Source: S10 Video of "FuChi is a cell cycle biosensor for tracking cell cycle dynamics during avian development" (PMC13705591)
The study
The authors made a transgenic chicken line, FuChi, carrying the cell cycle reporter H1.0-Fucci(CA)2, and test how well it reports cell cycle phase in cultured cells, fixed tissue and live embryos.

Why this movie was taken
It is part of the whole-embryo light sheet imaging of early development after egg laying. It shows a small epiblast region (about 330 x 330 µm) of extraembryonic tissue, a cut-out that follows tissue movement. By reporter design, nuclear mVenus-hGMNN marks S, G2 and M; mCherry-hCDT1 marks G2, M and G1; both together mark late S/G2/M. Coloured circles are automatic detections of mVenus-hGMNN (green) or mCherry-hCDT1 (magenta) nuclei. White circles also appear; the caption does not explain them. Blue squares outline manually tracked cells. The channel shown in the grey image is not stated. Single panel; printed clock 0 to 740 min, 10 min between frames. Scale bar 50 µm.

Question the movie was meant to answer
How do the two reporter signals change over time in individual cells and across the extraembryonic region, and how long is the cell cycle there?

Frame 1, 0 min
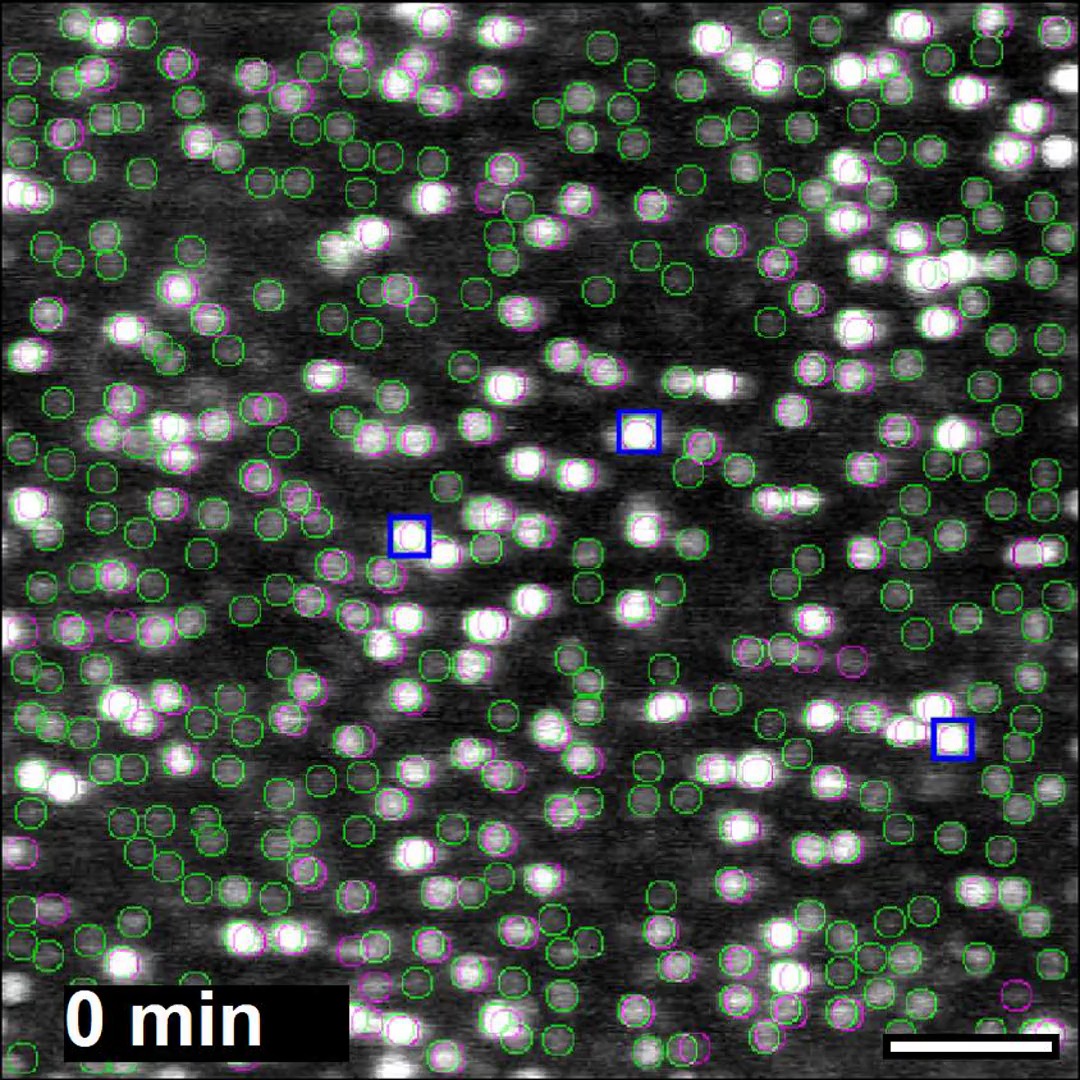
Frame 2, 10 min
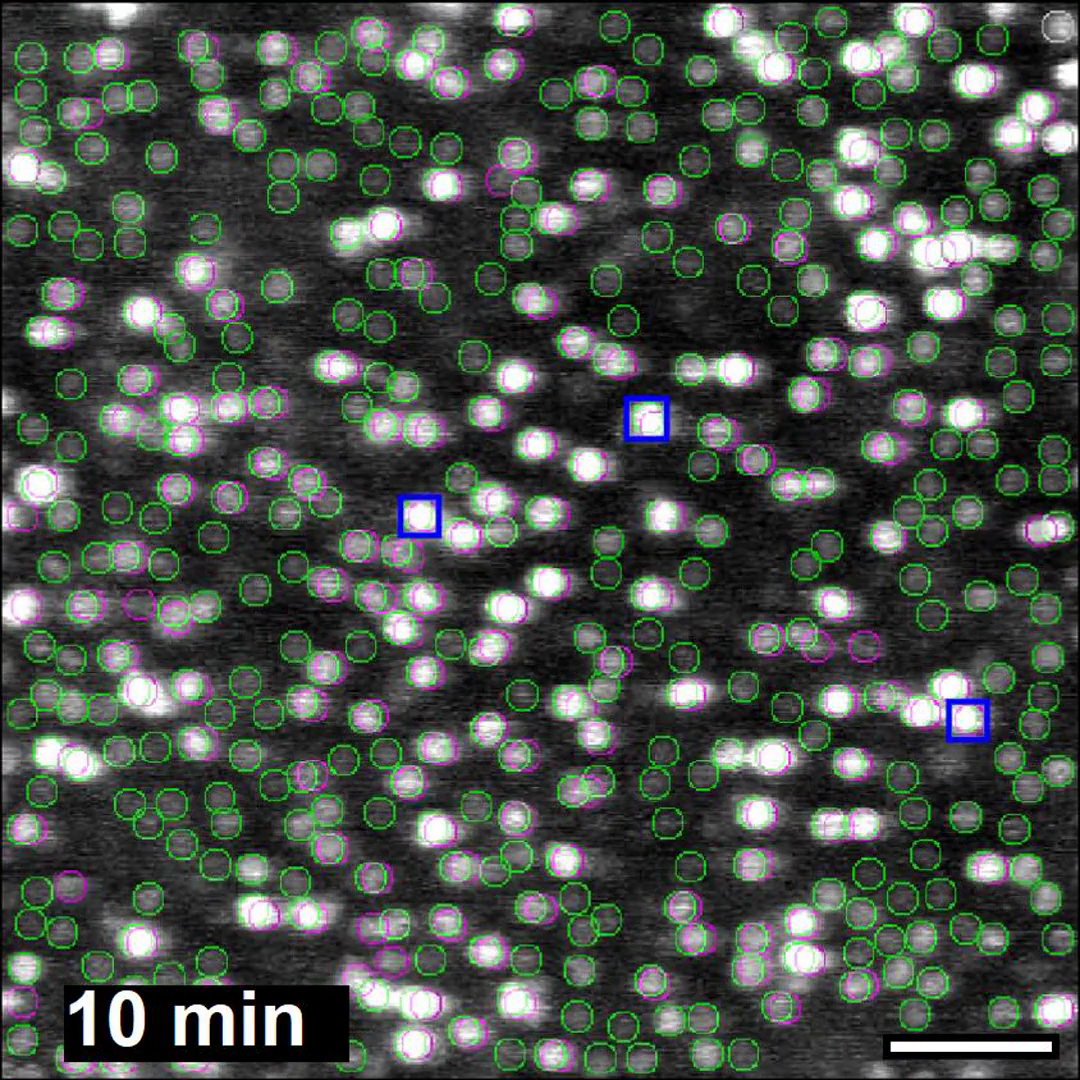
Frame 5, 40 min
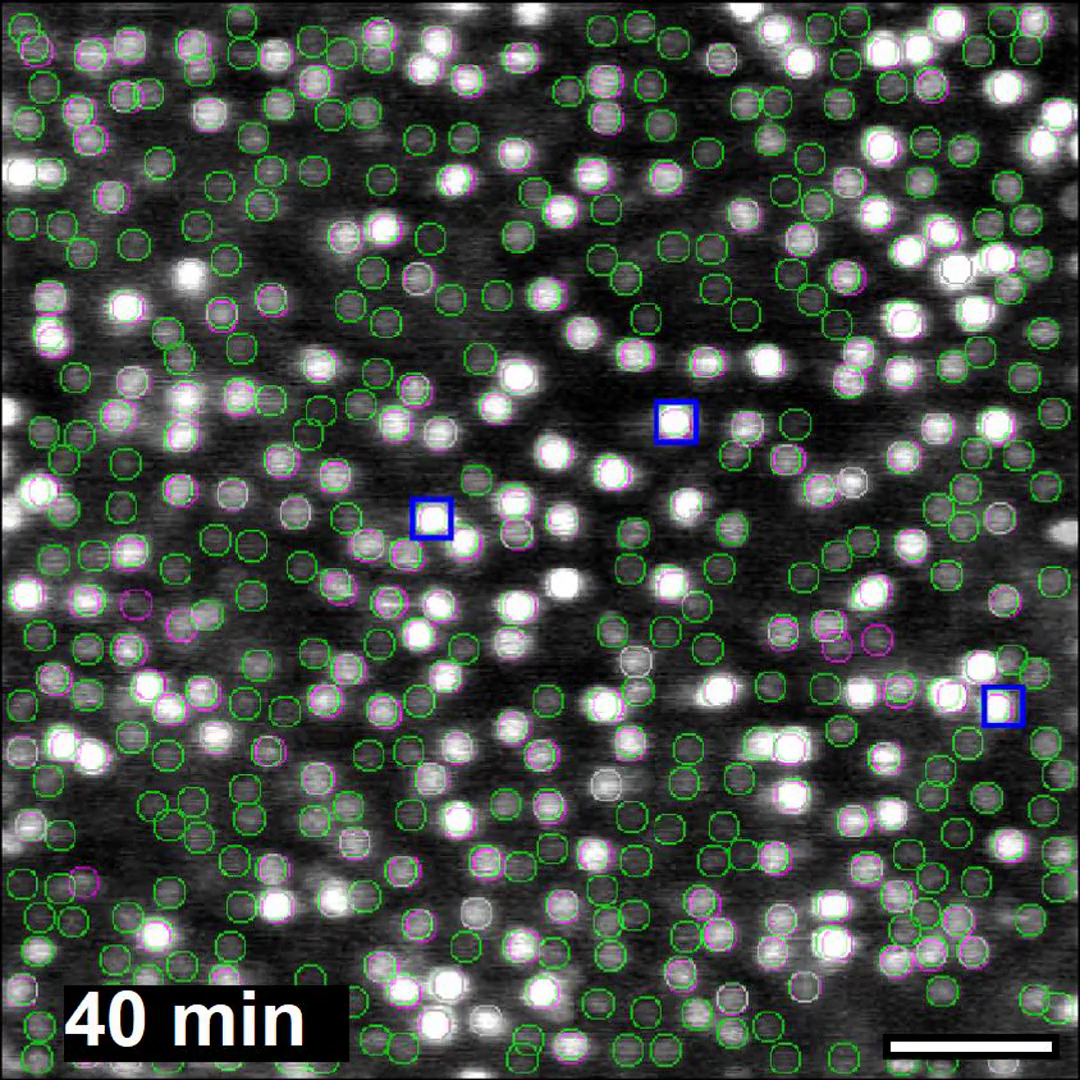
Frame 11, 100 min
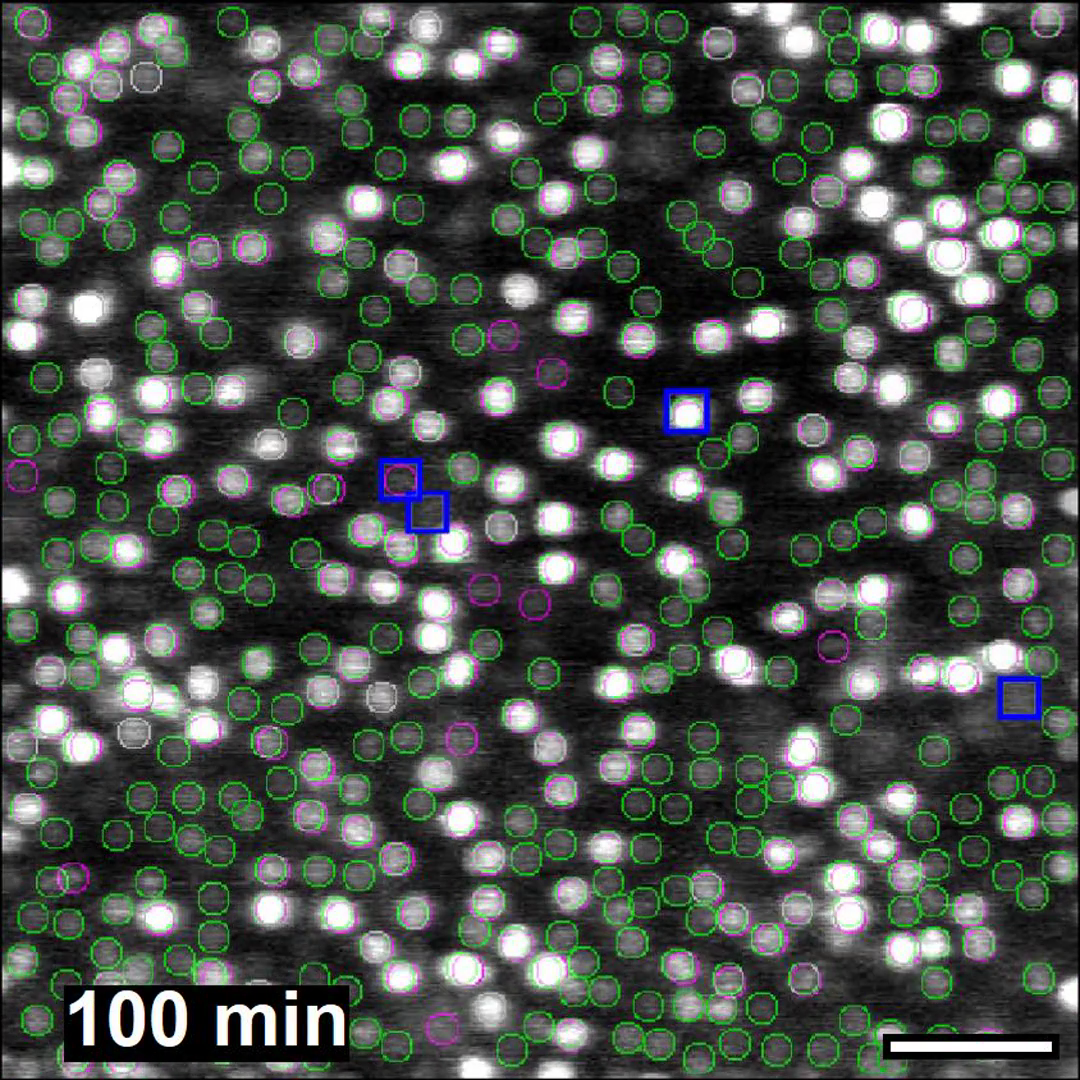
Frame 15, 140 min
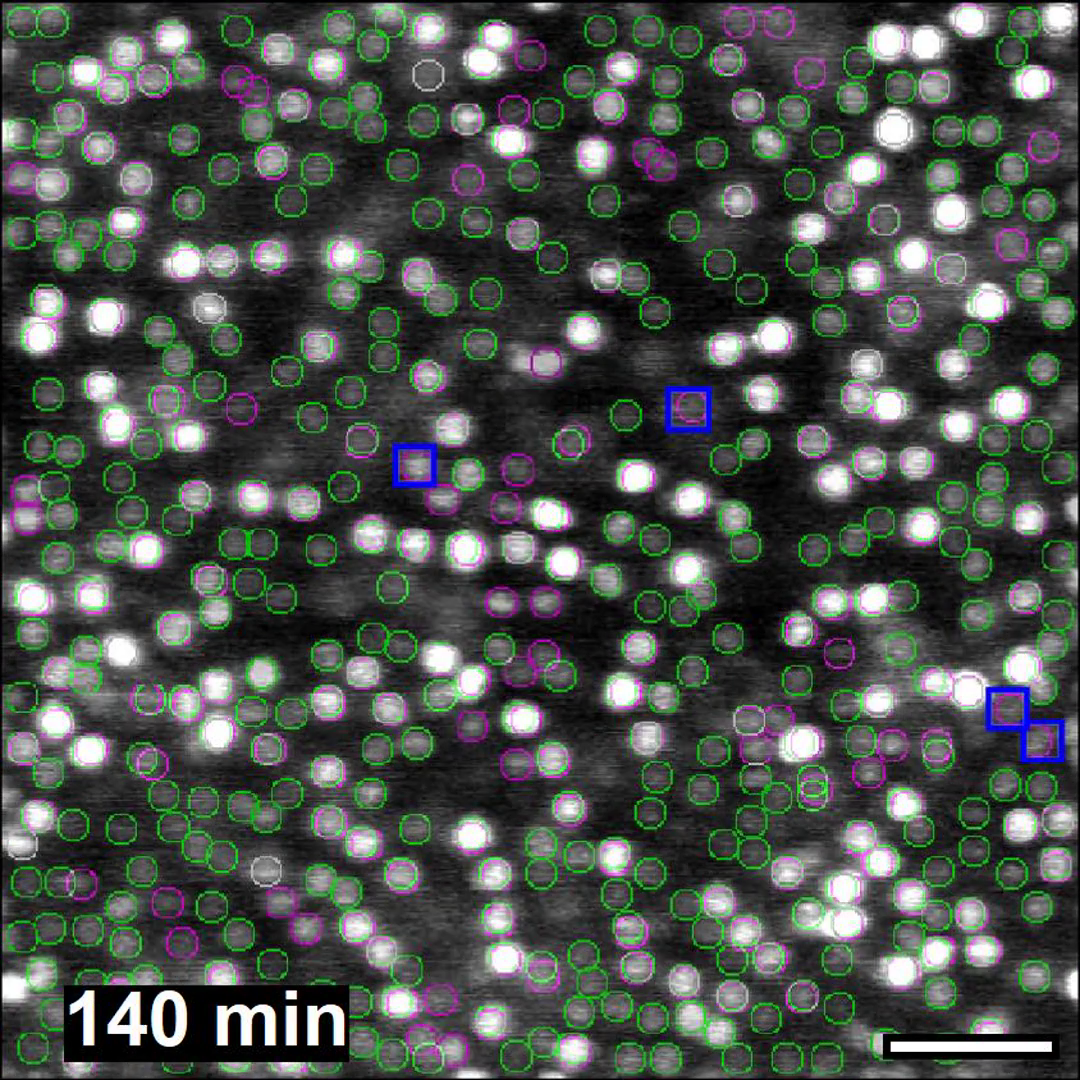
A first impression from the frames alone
Starting cells hold a very bright pre-mitotic state longer than their descendants do. Frames: all three boxed mothers are already very bright and double-positive at 0 min. They stay so for at least about 70, 90 and 110 min before fading. One cycle later, the rightmost descendant is very bright only from about 590 to 640 min and the uppermost one from about 650 to 700 min. The centre-left sisters divide after about 60 min of double detection and never become as bright. The mothers' values are minimum times, because they were bright before filming began. Inference: G2 may be prolonged in the first cycle after laying, for example by recovery from a cool-storage hold, and normal in the next. This would link the near absence of G1 at the start to a specific G2 delay. Bleaching, rising haze or the choice of bright cells for tracking could produce part of the difference.

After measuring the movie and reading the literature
Newly warmed chick embryo cells delay first division
In two regions of one chick embryo warmed after cool storage, cells that looked ready to divide when filming began hardly divided for about the first hour, then divided at a normal rate; the cause is untested.

The tests that would show cause could not be run: there are no unstored eggs, raw channels, PCNA traces or WEE1 inhibition here, and only one embryo allows single-nucleus timing. What follows is a timing result.

Cells with both reporters are in late S, G2 or M. The first reader saw three boxed mothers stay very bright for 70-110 min while descendants were bright only briefly. The pixels agree: mothers are saturated for 8, 10 and 12 frames, and the four descendants followed to mitosis spend 0-6 frames above 200. In S9, six mothers last about 12-22 frames and ten descendants 0-8. These mothers were picked already bright, so I tracked unselected nuclei.

Of 93 nuclei bright at frame 1 in S10, about 6 had left by 80 min; in later cohorts 45-67% had. After background subtraction, none of 428-900 bright cell-frames in frames 1-4 ended in an exit, about 1% did in frames 5-8, and 4-8% later. Bleaching and haze cannot make early exits vanish. S9 repeats this more weakly: three exits in frames 1-4, then about 1.5%, then 3-5%. Detection circles agree in S10 (25 of 27 early exits after at least 100 min of double labelling, about 35 of 135 late) and modestly in S9 (7 of 14, about 22 of 89).

Three results narrow the claim. First-cycle cells that become double-labelled during filming leave after an ordinary 45-70 min by circles, so the delay belongs to cells already waiting at time zero, not to every first G2. S7, probably another embryo, shows G1-only nuclei rising within 24-48 min, so the lag is not established across embryos. And a G2-specific delay is not shown: in S10 green-only nuclei followed from frame 1 were also still green-only at 120 min, though S9 does not separate early from mid-movie and S-phase brightening is equally slow again around frames 21-36.

Storage is a plausible cause, since the eggs were held at 16 C and warmed for one hour, but handling during mounting is a live rival. The paper reports the S/G2 start, links it to diapause, and plots the flat early G1 count in S6A Fig. Main Fig 7 was not available, so it may show more. G2/M arrest with WEE1 in cold-stored chick blastoderms is already published. What remains new is live timing of the restart in one embryo.

A side finding: in all seven frames tested, S10 matches S8's central box and S9 the edge box, so the embryonic and extraembryonic captions appear swapped.

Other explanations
(1) G2/M-specific hold (WEE1-type): about 25%, overlapping with the above. For: G1 is nearly empty before filming, the bright count rises while exits are rare, published G2/M arrest at 12 C. Against: S10 green-only nuclei stay green-only too; later-entering cells have normal dwell. (2) Handling, dissection or stage cooling pauses mitosis: about 25%, not excluded; S7's shorter lag would fit variable handling or warming time. It does not by itself explain the few G1 nuclei at 0 min. (3) Choice of bright cells: rejected as sufficient because unselected cohorts differ, though it does bias the boxed mothers. (4) Bleaching, haze, saturation: shorten late brightness dwell and dim late peaks, but cannot create the rarity of early exits. (5) Tracking failure: rejected; 82 of 93 nuclei are at risk at 80 min. (6) Phototoxicity: unlikely, the delay is at the start and resolves.

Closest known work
Nearest: PMC9033001 (opened by passages): chick blastoderms stored at 12 C arrest at G2/M with high WEE1; WEE1 inhibition lets them progress; at 18 C proliferation continues. Same: storage arrest before mitosis. Differs: stored at 12 or 18 C for 7-28 days, fixed-tissue assays, no live timing of exit in the passages read. What is left as new: live single-nucleus timing of the restart, in one embryo held at 16 C. PMC9800875 (opened by passages): cites that arrest; studies resumption by morphology and genes. PMC6842169 (opened by passages): FUCCI killifish, synchronous diapause exit with a mitotic burst from diapause II. PMC13705591 (source, opened by passages): S/G2 start, partial synchrony, plotted G1 lag. PMC8242057 not openable.

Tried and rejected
First tracking run returned nothing, rewritten. MEASUREMENTS AGAINST OR NOT SUPPORTING: S7 G1-only nuclei rise within 24-48 min. S9 has exits from frame 4, and its mid-movie brightness dwell stays long (130-160 min with onset seen at exits in frames 33-56), so dwell there does not separate the cycles. S9 circle dwell >=80 min is 11% of 9 (frames 6-10) and 50% at frames 11-40 or 33% at 41-52, against 33-38% late; only the >=100 min cut shows a modest excess. S10 exits at frames 6-10 include 3 of 8 with onset seen and a 20 min dwell. Later-entering first-cycle cells have normal circle dwell. S9 green-only nuclei do not progress faster until late. Green-only brightening is slow at frames 1-6 (S10 x1.08-1.09, S9 x1.10-1.12 per 60 min) but equally slow near frames 21-36 (x1.13-1.14, x1.08-1.12), so it does not prove an initial S-phase stall; later it is x1.26-1.74 in S10 and x1.32-1.56 in S9. Searches for live mitotic restart in stored avian eggs found none among open titles and abstracts.

